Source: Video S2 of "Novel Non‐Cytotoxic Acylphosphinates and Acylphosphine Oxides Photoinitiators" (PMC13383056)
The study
The authors make new photoinitiators, molecules that start polymerisation when lit, and compare them with the commercial photoinitiator TPO. Part of the work follows live cells exposed to a compound to see how the cells respond.

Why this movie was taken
It belongs to the cell-compatibility tests. Mouse C3H10 T1/2 mesenchymal stem cells were filmed with a HoloMonitor M4, a label-free holographic live-imaging system. From the way the text cites the videos, this is one of two movies of cells treated with TPO; the compounds were used at 50 µM. There is no fluorescent marker: the image is a holographic phase image, and colour follows the printed scale from 1.3 µm (purple) through blue and cyan to 19.8 µm (yellow), probably cell thickness; black is background. Single panel, one field of view. The printed clock runs from 0:00 to 20:00 hrs (the text gives an 18-h monitoring period); 41 frames, so about 30 min apart if evenly spaced. The scale bar is 300 µm, marked every 75 µm.

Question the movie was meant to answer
How do the shape, movement and number of the cells behave over time in the presence of this compound?

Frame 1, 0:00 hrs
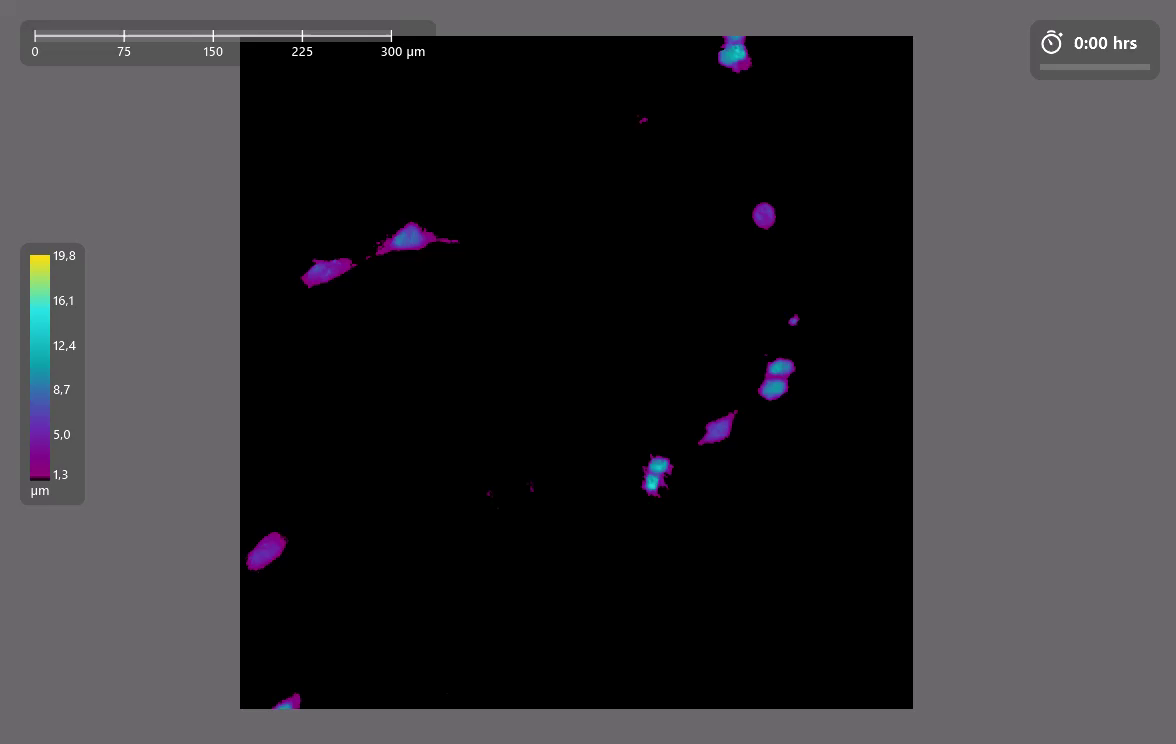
These mouse C3H10T1/2 cells are mesenchymal stem cells that grow attached to the dish. Integrin adhesions and actin stress fibres normally flatten them into spindles, and they crawl by extending a lamella and retracting the rear. To divide, they round up, thicken, split and respread. The experiment asks whether 50 µM TPO disturbs this cycle. Light splits TPO into radicals, but holographic imaging typically uses low-dose red light, which TPO barely absorbs, so the movie probably tests mainly the intact compound. The phase signal depends on both thickness and refractive index, so a brighter cell may be taller, denser or both.

At the start the culture is sparse, with roughly a dozen cells and little contact among them. Several are attached and polarised: one of two neighbouring cells sends out a thin process, and a lone spindle tapers at both ends. Two closely paired sets of compact bodies reach about 10–14 µm, much thicker than the spindles. They could be recent daughters or incompletely spread neighbours; one frame cannot decide. A smooth, round cell without processes is thin, which argues against mitosis; it may be poorly attached or damaged. Lamellae below 1.3 µm would be invisible, so true spreading is probably underestimated.

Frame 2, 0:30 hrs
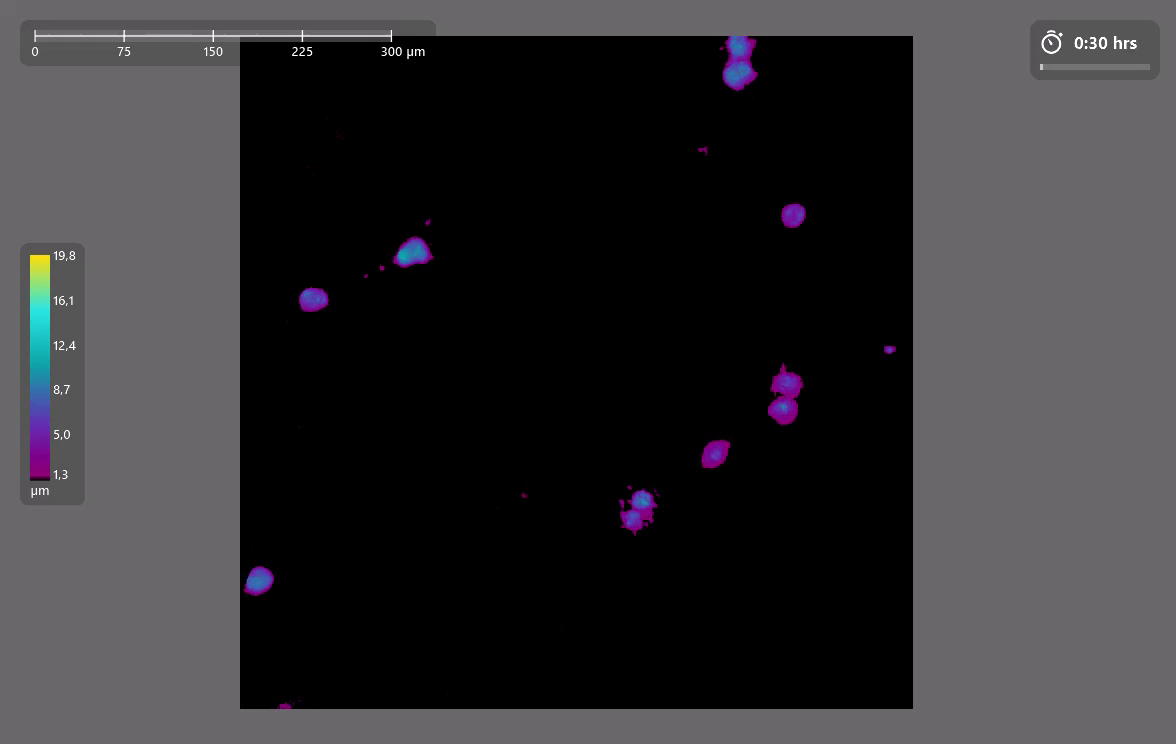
Within half an hour the spread cells lose their polarity and round up, probably because adhesions release while actomyosin still pulls the cell edges inward. The triangular cell withdraws its thin process and thickens from about 8.5 to 10.5 µm, leaving tiny specks nearby that may be remnants. Its neighbour and the elongated cell near the lower edge also round and thicken. These three keep their phase signal summed over the cell within about 10%, or gain some, so they are contracting with their contents still inside. So many cells rounding together argues against mitosis.

The lone spindle and both compact pairs behave differently. The spindle loses its tips and the pairs become rounder, yet each loses a fifth to a third of its summed phase signal. Summed phase follows dry mass, so flattening or water entry alone should hardly change it. Early leakage of cytosol is the likelier reading, although margins below 1.3 µm would hide some signal. The smooth round cell keeps its signal, which argues against a general calibration change. Spiky fringes on the pairs resemble retraction fibres.

An early TPO effect is possible, but handling could also round the cells. Most cells share a displacement of about 20 µm, a field shift rather than migration. The round cell and a body about 9 µm wide, which travels about 80 µm, move independently, as loose material would. No division is visible.

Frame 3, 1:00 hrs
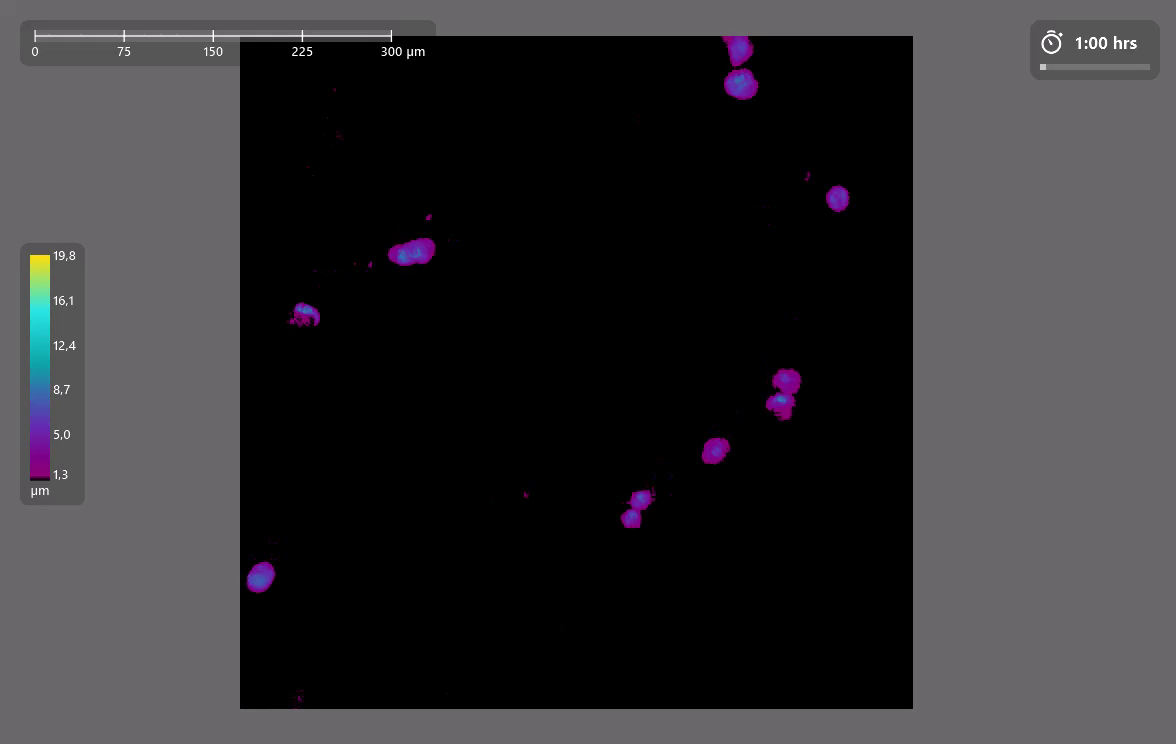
The cells are probably losing their contents, not just their shape. Between 0:30 and 1:00 every attached cell fully in view loses summed phase signal: about 40% in the lower pair and in the leftmost of the two upper-left neighbours, and about 10–25% in the others. Cell areas mostly stay the same or shrink, so this does not look like spreading. Leakage of cytosol through a damaged membrane would produce it, although this movie has no membrane-integrity marker. The smooth round cell changes by only about 2%, so the whole image has not simply dimmed.

The former spindle loses its remaining pointed shape, and the lower pair loses most of its fringe. The leftmost neighbour is reduced to a thick crescent beside a frayed thin margin. Because nearly half its signal goes at the same time, partial emptying or blebbing fits better than protrusion. One cell of the right-hand pair has a ragged thin edge facing away from its partner, which could be a bleb, a lamella or a thinning margin.

The formerly triangular cell is now elongated and two-lobed. It too loses about a fifth of its signal, which division would not cause, so mitosis is unlikely.

The smooth round cell travels about 40 µm while its neighbours barely move. Without a visible lamella, it is probably drifting rather than crawling. TPO's role remains unresolved.

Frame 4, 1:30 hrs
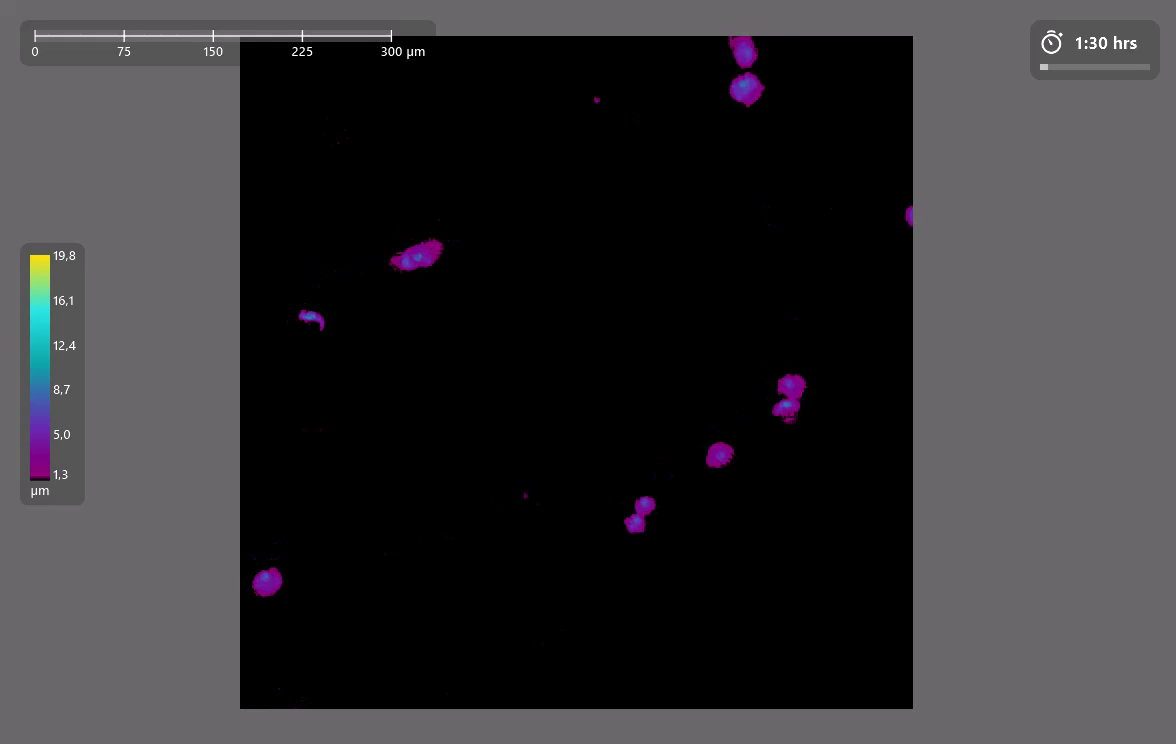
The cells keep losing phase signal, so the formerly two-lobed cell is probably thinning rather than respreading. Its outline lengthens and its edges become ragged, but its visible area grows by only about 4% while its summed signal falls by about a quarter. A cell gaining adhesions should keep its mass as it spreads. Cytosol is therefore more likely to have leaked, leaving a thin margin that crosses the display threshold and looks frayed. No furrow has separated the lobes, and a small dense spot now stands out in the middle, perhaps the nucleus or nucleolus.

Its neighbour loses the frayed margin, leaving a small curved body with a short tail. It now holds about two-fifths of the signal it had at 0:30, so it has lost material as well as area. The lower-left cell loses about a third in this half-hour alone, without getting smaller.

In the right-hand pair, the lower cell keeps its ragged fringe, now broken by gaps, which suggests a very thin margin or retraction fibres. No cell recovers its spindle shape. TPO's role still cannot be settled here.

The smooth round cell travels about 60 µm in half an hour and is leaving the field, faster than typical mesenchymal crawling. This strengthens the case for drift, and its exit is not a death.

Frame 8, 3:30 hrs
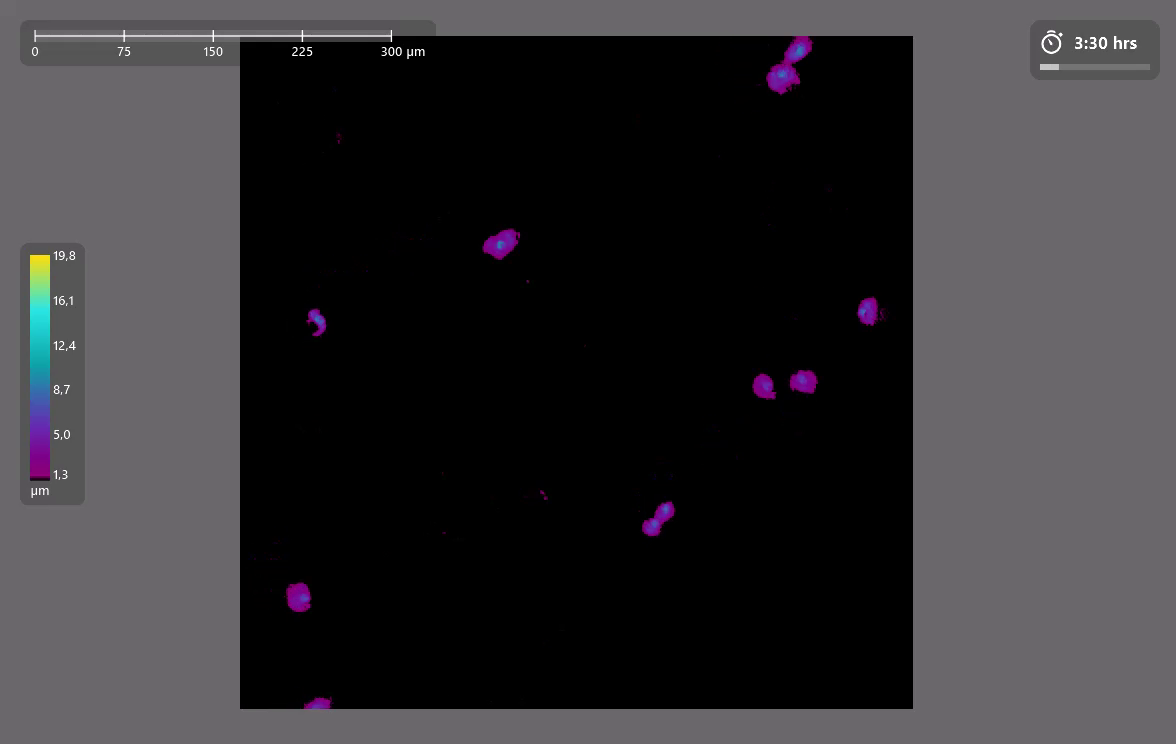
The loss of contents slows and the cells' hold on the dish proves weak. By 3:00 the fully visible cells have lost about 50–60% of their peak summed phase signal, most of it before 1:30. The cell that had lengthened draws in by 2:00 and ends shorter, with one dense core instead of two spots, and its summed signal is unchanged during that contraction. The core is probably dense nuclear material that stays behind when soluble cytosol escapes.

The right-hand pair loses its fringe and separates by 3:00, showing weak cell–cell contact. Then, in the last half hour, the short cell shifts about 65 µm, far faster than typical mesenchymal crawling. If size and signal identify them correctly, the former spindle moves about 70 µm and one of the separated cells about 100 µm, while its former partner barely moves. The top pair and the lower-left cell move 25–30 µm and the crescent-shaped cell only a few micrometres. A uniform field shift would not do this; fluid motion or a jolt probably displaced loosely held cells. The top and lower pairs stay joined.

A cell appears at the lower edge, either carried in or returning after the early field shift. No division is evident. The lost signal fits membrane damage better than incomplete settling does, but the movie alone does not show its cause.

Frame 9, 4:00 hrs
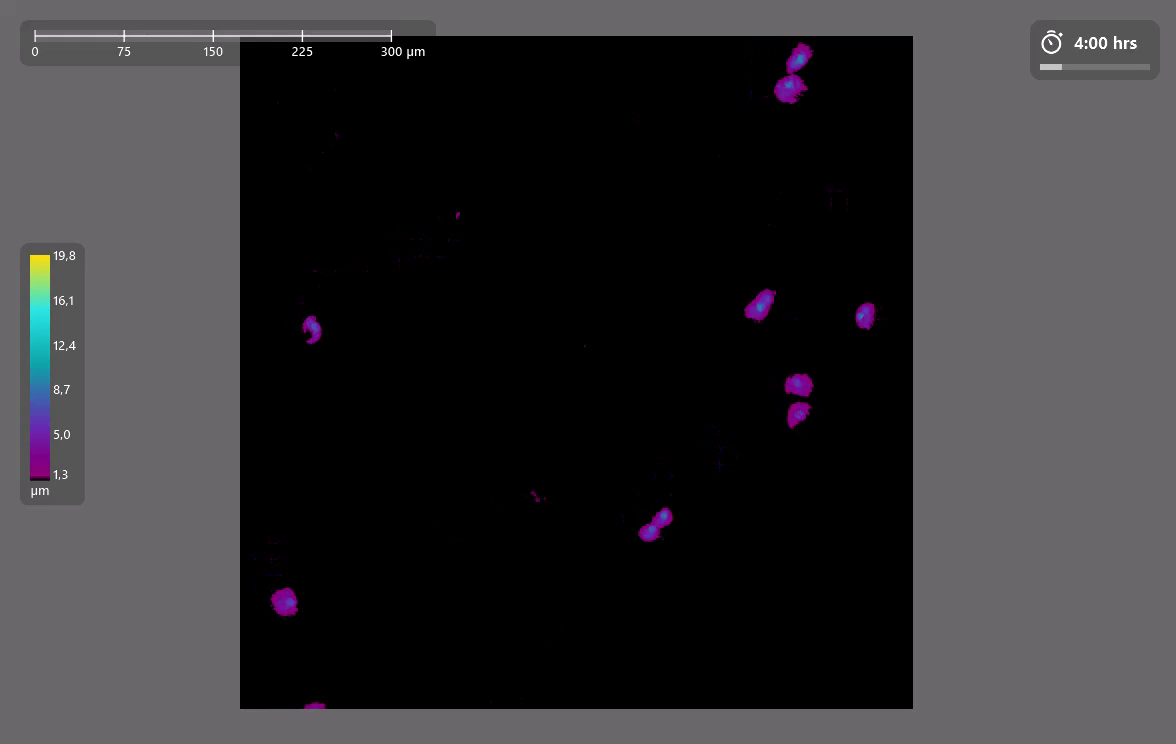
The cell that broke loose earlier has now almost certainly lost its hold on the dish. It reappears about 225 µm away beside the right-hand cells, assuming its similar short body, single core and summed phase signal identify it correctly. That is far beyond typical mesenchymal crawling, so medium flow probably carried it. It arrives with about 10% less signal than at 3:30, so the trip itself cost it little. Having already lost more than half of what it held at 0:30, however, it is probably a partly emptied cell, and its core of about 8–9 µm does not show that it is intact.

Most other cells shift only 4–13 µm, so adhesion differs from cell to cell. The crescent-shaped cell and the lower pair still hold their places, probably through remaining adhesions or simply because they are stuck.

Of the two separated cells on the right, one stays nearly in place while another apparently swings around it by about 40 µm and becomes wedge-shaped. They are now close but still divided by a gap, and two cells remain two, so this is not division. No cell visibly respreads, which fits cells that have lost their contents and can no longer drive protrusion.

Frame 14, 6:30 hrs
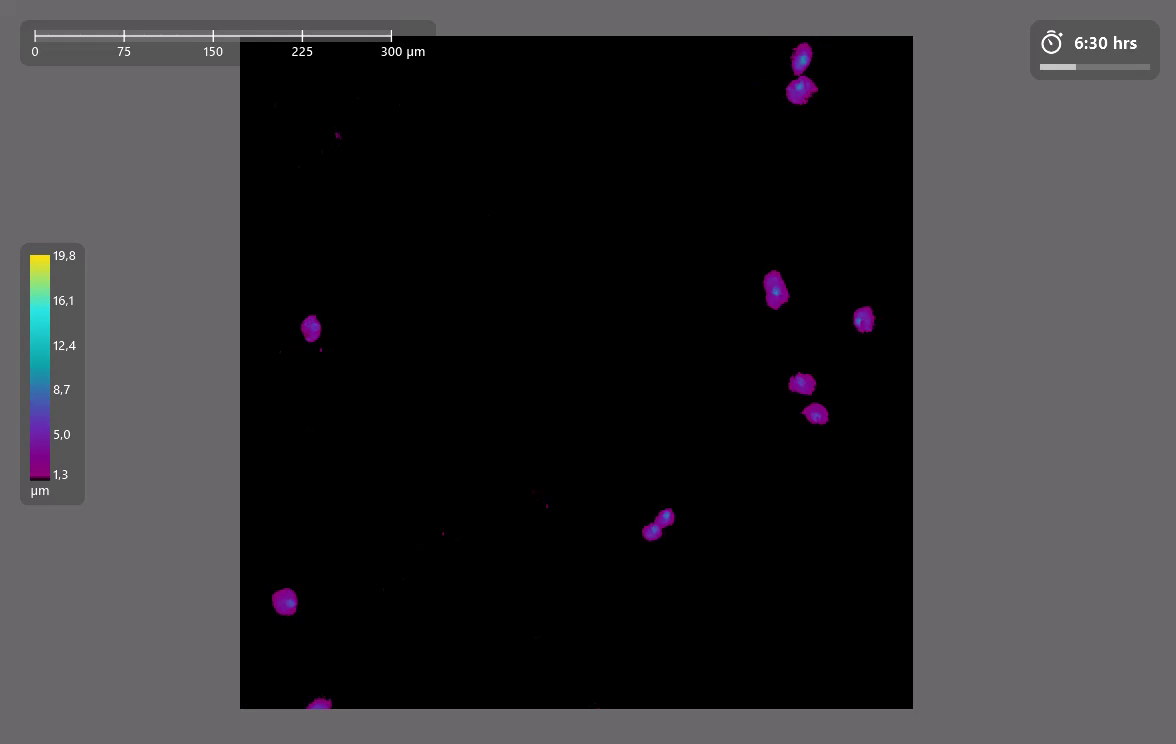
The cells settle into a nearly motionless, rounded state rather than recovering. The carried-in cell turns over the first hour, moving its centre about 15 µm relative to its neighbours, then stops. It has regained some hold or simply come to rest. The wedge-shaped cell beside it shifts about 13 µm by 4:30 and stops too.

Thin fragments still come and go between frames while the cells stay put, so some anchorage, or just their weight, probably holds them. Living fibroblast-like cells normally keep reshaping their edges, yet these outlines barely change after 5:30, which suggests little or no actin-driven protrusion. Summed phase signal no longer falls, so whatever could leak has probably gone and the dense cores are what remains. That is what already-permeabilised cells would look like, although the image cannot prove death.

The exception is the crescent-shaped cell, whose hollow closes between 5:30 and 6:30 to leave a compact oval. Its summed signal stays about the same while its peak drops from about 7 to 5.5 µm, so material has levelled out across the cell rather than been added. All eleven visible cells remain and none divides.

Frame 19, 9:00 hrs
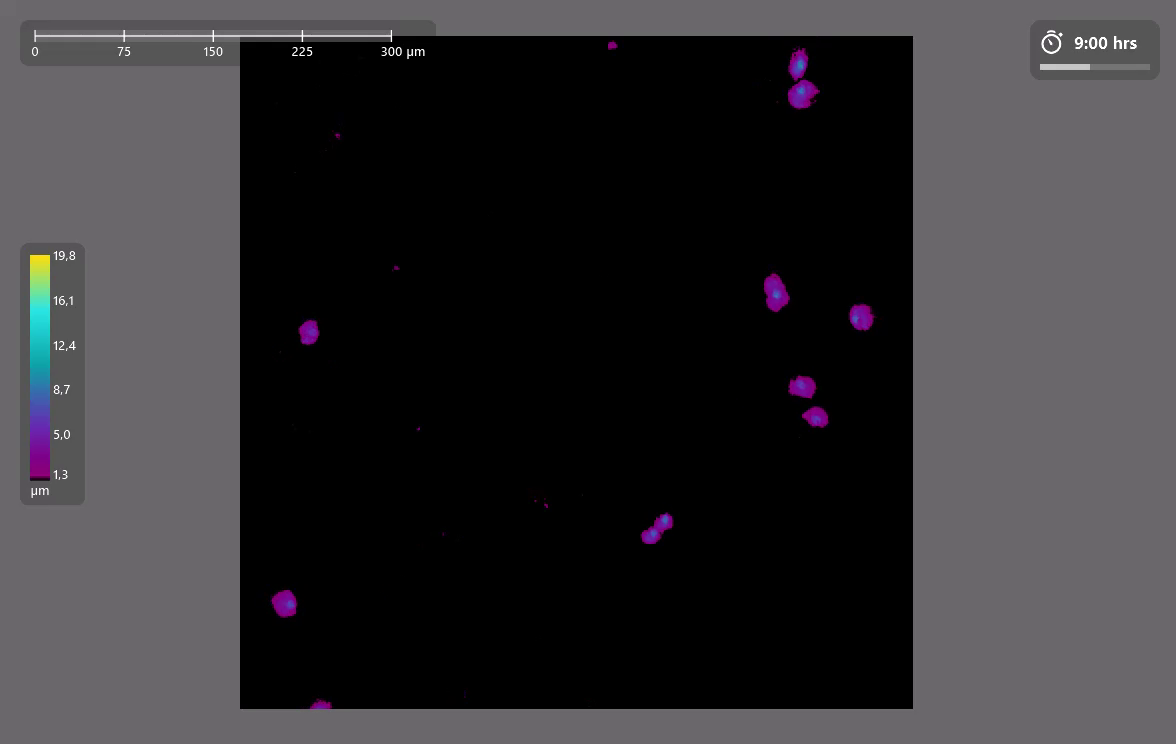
The cells remain arrested: for another two and a half hours none respreads, crawls or divides. All eleven keep their places relative to one another to within a few micrometres, with a typical residual step below 1 µm per half-hour, so even the cell that was carried across the field is now staying put. Their edges flicker slightly without building a lasting protrusion, which points to little productive actin assembly, or to no living activity at all.

The dense cores persist and each cell's summed phase signal stays within about 10%. Since most cells lost half or more of their signal in the first hours, this stability shows only that leakage has finished; it is no evidence of intact membranes. A crawling, growing cell would keep changing its outline.

The lower pair is still joined after nine hours. Healthy daughters of fibroblast-like cells usually respread within an hour or two, so these are either daughters that stalled or died or simply stuck neighbours.

A body about 8 µm wide appears at the upper edge, small enough to be a fragment, and probably drifted in. Prolonged arrest after an early loss of contents fits acute toxicity.

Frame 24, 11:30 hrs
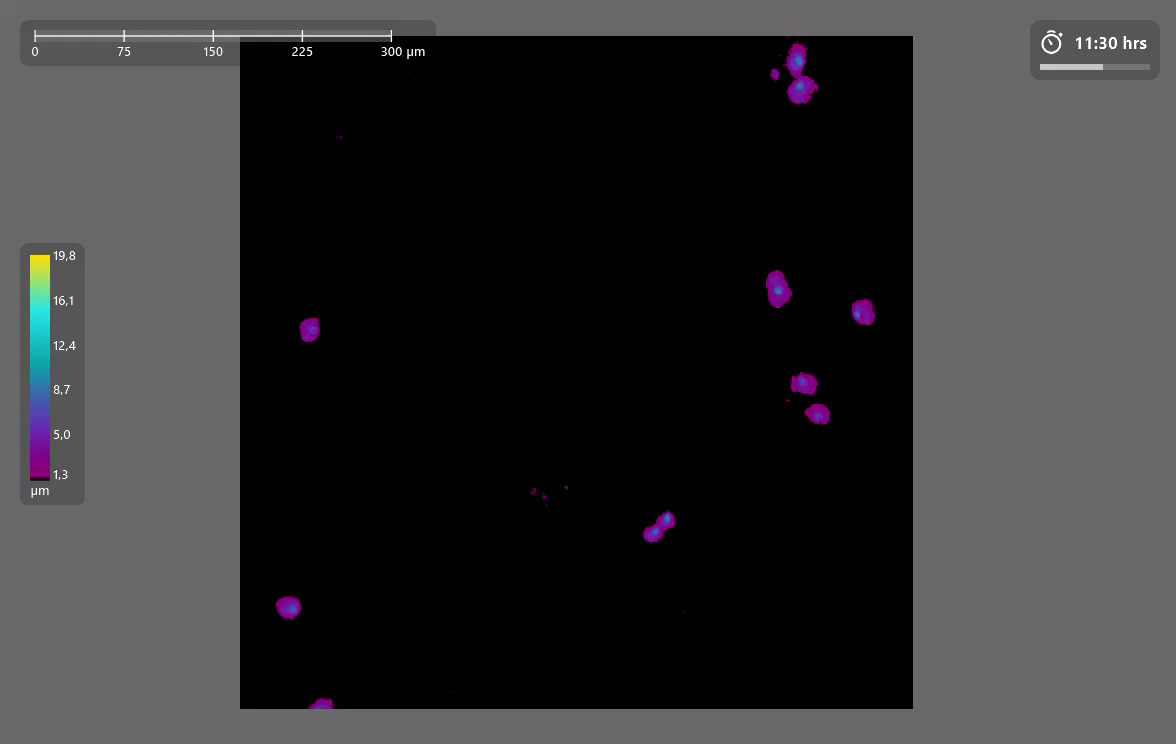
The cells stay arrested, but they are probably held to the dish rather than merely resting on it. The small body that appeared at the upper edge moves about 100 µm in the first half-hour, then about 20 µm per half-hour, and stops by 10:30 beside the upper pair. A passive fragment in slow medium flow would move like this. Most cells meanwhile keep their mutual positions to within a few micrometres, so residual adhesion or weight resists that flow. The fragment may have settled or stuck to the dish or a cell margin; nothing shows uptake, and it is not a new daughter. By 11:30 a second, tiny fragment is visible close to the two right-hand neighbours.

The lower-left cell is the exception: by 9:30 it shifts about 6 µm relative to the others and becomes a more compact oval, then stops. Its area falls by about 15% while its summed phase signal stays the same, so it has drawn in or tilted without losing more material. One brief step is not sustained crawling.

No cell divides or respreads, and none loses further signal. The cells have probably been inert, leaked-out bodies since the first hours, though nothing here tests viability directly.

